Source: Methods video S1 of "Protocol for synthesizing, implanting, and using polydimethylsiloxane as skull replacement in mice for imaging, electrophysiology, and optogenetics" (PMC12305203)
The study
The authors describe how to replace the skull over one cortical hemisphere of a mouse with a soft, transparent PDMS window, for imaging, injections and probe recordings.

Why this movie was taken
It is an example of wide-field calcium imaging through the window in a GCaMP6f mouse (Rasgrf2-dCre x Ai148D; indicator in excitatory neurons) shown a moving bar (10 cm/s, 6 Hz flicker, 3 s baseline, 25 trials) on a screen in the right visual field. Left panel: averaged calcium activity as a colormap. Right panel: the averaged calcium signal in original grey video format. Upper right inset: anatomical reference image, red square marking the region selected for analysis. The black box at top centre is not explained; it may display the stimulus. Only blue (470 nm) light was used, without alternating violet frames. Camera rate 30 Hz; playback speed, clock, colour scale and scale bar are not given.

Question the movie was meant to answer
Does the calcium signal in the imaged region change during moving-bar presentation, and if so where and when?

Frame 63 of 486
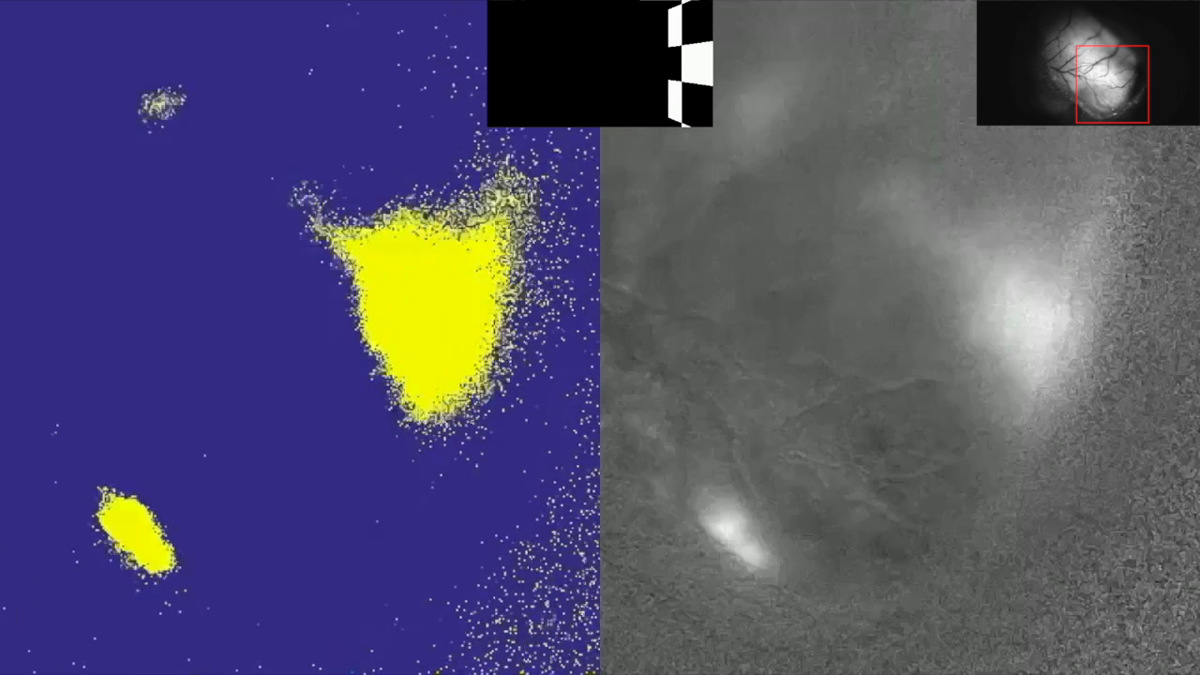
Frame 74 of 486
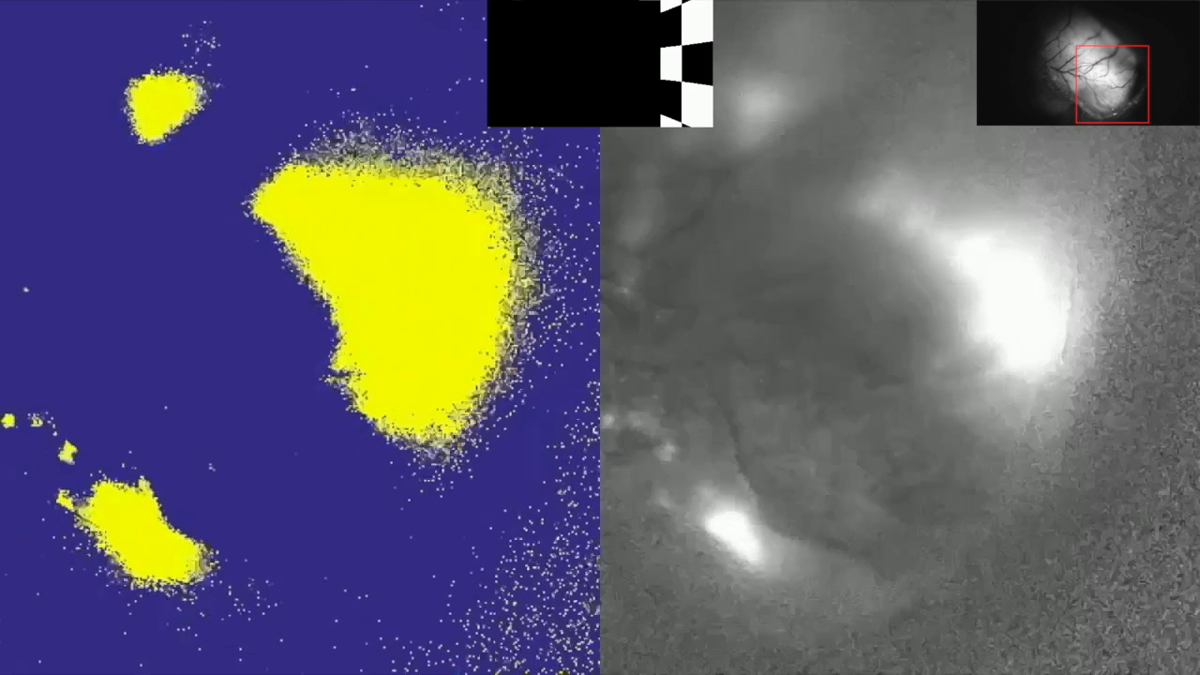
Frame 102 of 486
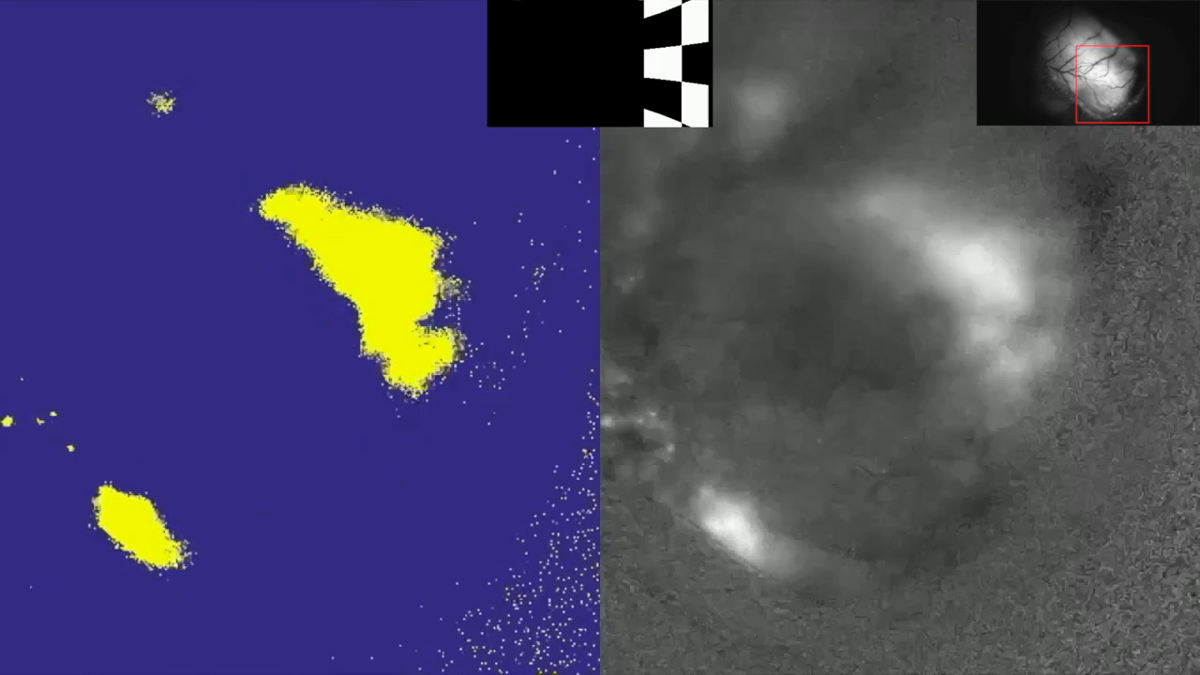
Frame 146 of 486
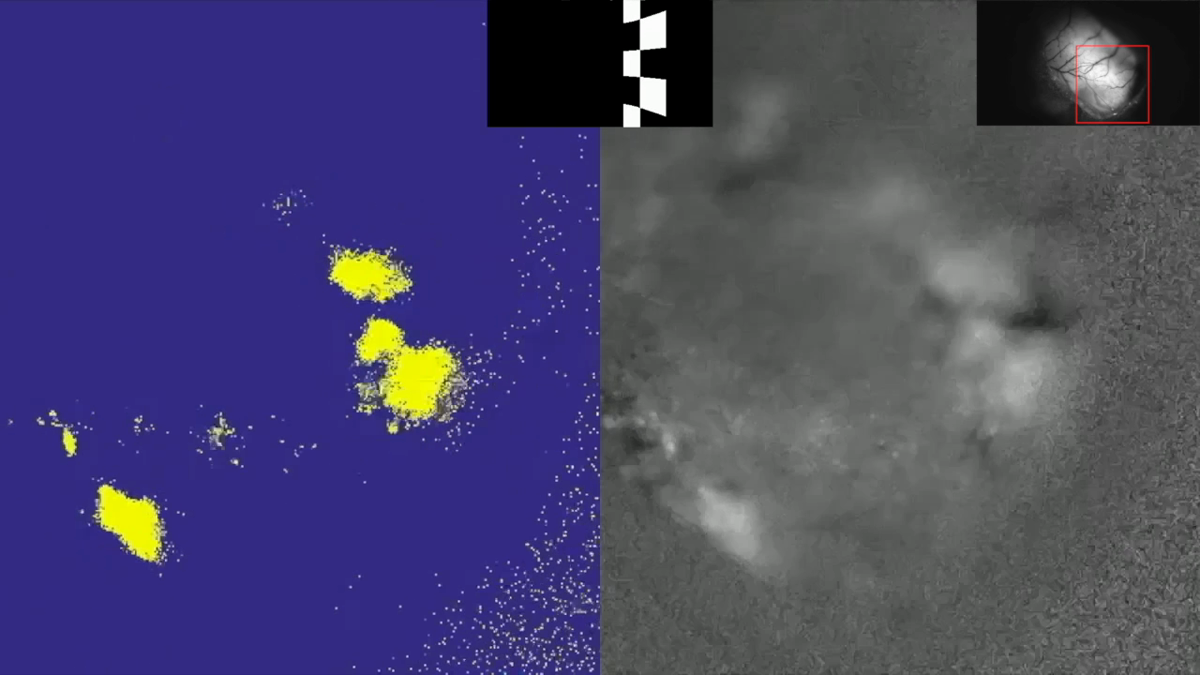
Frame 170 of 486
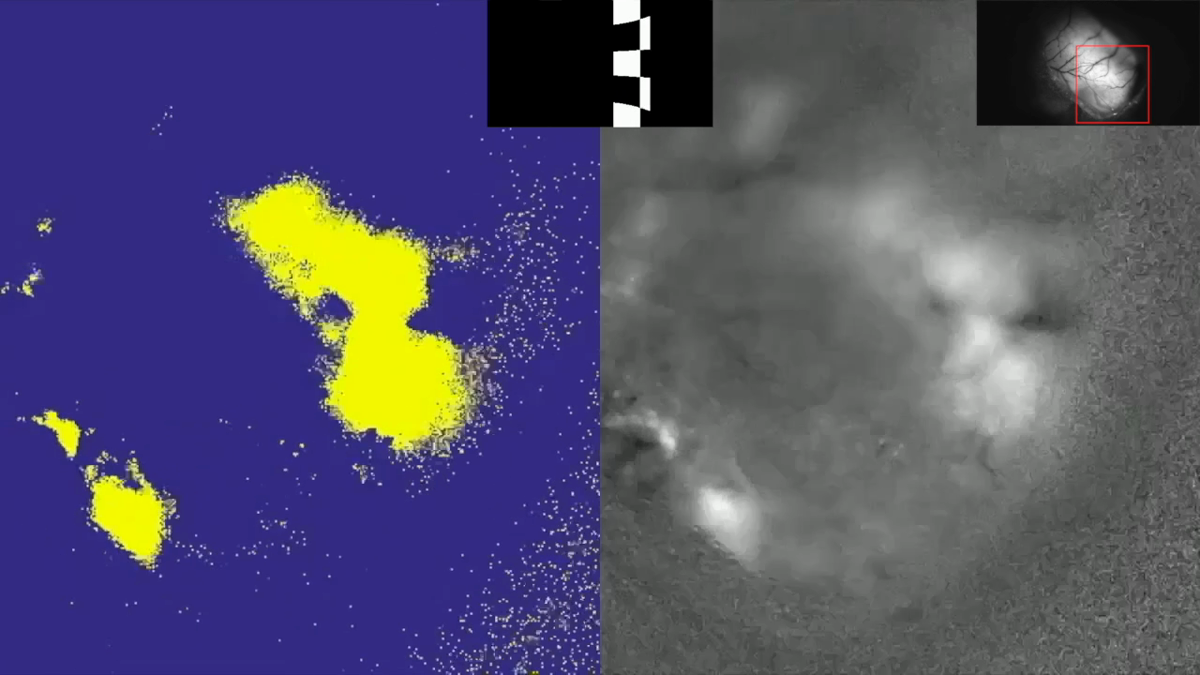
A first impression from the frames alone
Two active fronts start far apart and converge on a central strip as one bar crosses. Frames: excitatory populations respond first at two distant sites (63-84). Over the bar's pass their inner edges advance toward each other, form a nearly closed ring by 318 and fill the centre around 347-389, while the outer edges retreat. Established: mouse V1 and lateral areas carry mirror-reversed maps of horizontal position that meet near the vertical meridian. Inference: one bar drives two mirrored maps, and the late strip lies near their shared border. The opposite motion of the two fronts is hard to get from uniform brightening, brain displacement or threshold spread. The areas are not identified, and blood absorption may exaggerate the outer retreat.

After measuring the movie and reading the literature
Two cortical sites close in as bar passes
As a bar crosses the mouse's view, activity sweeps across most of visual cortex toward a second, smaller patch that mainly stays put and slides sideways, which fits known visual maps but does not by itself show two mirror-image waves.

The first reader saw two active fronts that start apart and converge as one bar crosses. The tests that would decide whether these are mirrored maps (reversed bar, field-sign map, blood correction) cannot be run: there is one averaged movie, one animal and one direction. One test I could run went partly against the idea, so the claim is narrowed.

What is seen: two distant sites brighten together at frames 57-63. The large one then sends a clear sweep across cortex. With the spatial mean removed in each frame, its crest moves from 15% to 63% of the line joining the sites, and leading time is ordered on 5 of 5 parallel lines. Shared brightness, thresholding and brain movement do not explain it.

The small patch is different. Its crest stays at 87-89% until about frame 260 and reaches only 77% by about frame 350. Timing around it is concentric, later outward in 10 of 10 testable directions; a simulated stationary patch also gives positive ordering in 10 of 10. My earlier reading of inward rays as an opposing front therefore fails. The patch's centroid slides about 16 sampled pixels to the upper left but only 4-5 toward the large front. A small inward shift is real: pixels inside the core rise from about 14 to 44-48 grey levels while the core fades. Core fading is partly expected from blood absorption under blue light alone. The ring and filled centre are also incomplete on the authors' mask, and the outer large patch re-lights at frames 255-283.

The likely cause is ordinary retinotopy: V1 is swept from its peripheral to its near-midline representation, and the small patch is a lateral area such as LM with a mirrored map. That follows from left cortex and right-field screen, icon motion and established knowledge. Area names, mirror reversal and meridian border are untested here.

The source paper says only that activity was detected. Its Figure 4 shows a Gabor response; Figures 3, 5, 6, 7, 8 and the graphical abstract contain no bar data. The nearest opened paper, PMC5218535, used wide-field GCaMP6 with drifting checkerboard bars, provides an averaged sweep movie, reports retinotopic reversal at V1's border and a widespread onset transient on black. Nothing new remains beyond another animal seen through a PDMS window. The sweep is genuine and already known; two equal converging fronts are not demonstrated.

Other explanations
1) Small patch essentially stationary; concentric timing comes from a core that peaks early and surroundings that follow shared brightness. For: simulation reproduces positive ordering in 10 of 10 directions; first fixed pattern holds 71% of variance. Against: real shift of 16 sampled pixels up-left, second pattern 20.5%, much stronger ordering upward than simulated (rho 1.0 and 0.99 versus 0.73 and 0.31 at 90 and 120 degrees). About 0.25 for the lateral side.
2) Blood absorption darkens the core and pushes the apparent patch inward. For: 470 nm light only, core reaches -45 by f370, vessels darken after about f300. Against: inner pixels rise above baseline. Likely contributor; sole cause of the lateral shift 0.1; sole cause of the large sweep 0.02, because its leading edge is brightening.
3) Threshold spread with global brightness: large front survives mean removal; 0.02 for the large front, not excluded as part of the lateral halo.
4) Brain displacement: <0.01.
5) Spread through lateral connections instead of retinotopy: 0.03; one direction cannot exclude it.
6) Onset transient: PMC5218535 reports a widespread rise when a checkerboard appears on black; it may explain the simultaneous start, not the later sweep.

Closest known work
Nearest: PMC5218535 (opened), An extended retinotopic map of mouse cortex. Same: wide-field GCaMP6, drifting checkerboard bar, trial averages (its Video 1 shows a nasal-to-temporal sweep; I read its legend but could not watch it), retinotopic reversal at V1's functional border, later fluorescence decline that may be vasodilation, global onset transient on black. Differs: four directions, sign maps, 14 mice. Left as new here: nothing beyond another animal through a PDMS window.
PMC8826313 (opened, keyword passages): intrinsic imaging with both sweep directions to delimit V1 and higher areas.
PMC12119086 (opened): haemodynamic occlusion lowers GFP signal in V1 during gratings.
PMC12436497 and PMC7888605: abstracts only. Wang and Burkhalter 2007 and Garrett 2014 are cited in the atlas, not opened.

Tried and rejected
Raw peak-time map: snaps to shared brightness bumps. Rays from the small patch, used as evidence in my first draft: rejected, because a stationary patch gives the same ordering. Raw peak frames on the lateral side (74, 84, 268, 324, 352, 387): kept only as description, same weakness. Leading times f143-180 near the centre of the main line: low-amplitude spot by excluded tissue, not a third front. The centroid test uses a fixed box, so separate small bright spots at its upper left may add to the sideways shift. Time in seconds: full flicker cycle about 9 frames, display rate unstated. Literature searches gave retinotopic atlases and haemodynamics papers, none describing two converging waves in those words.

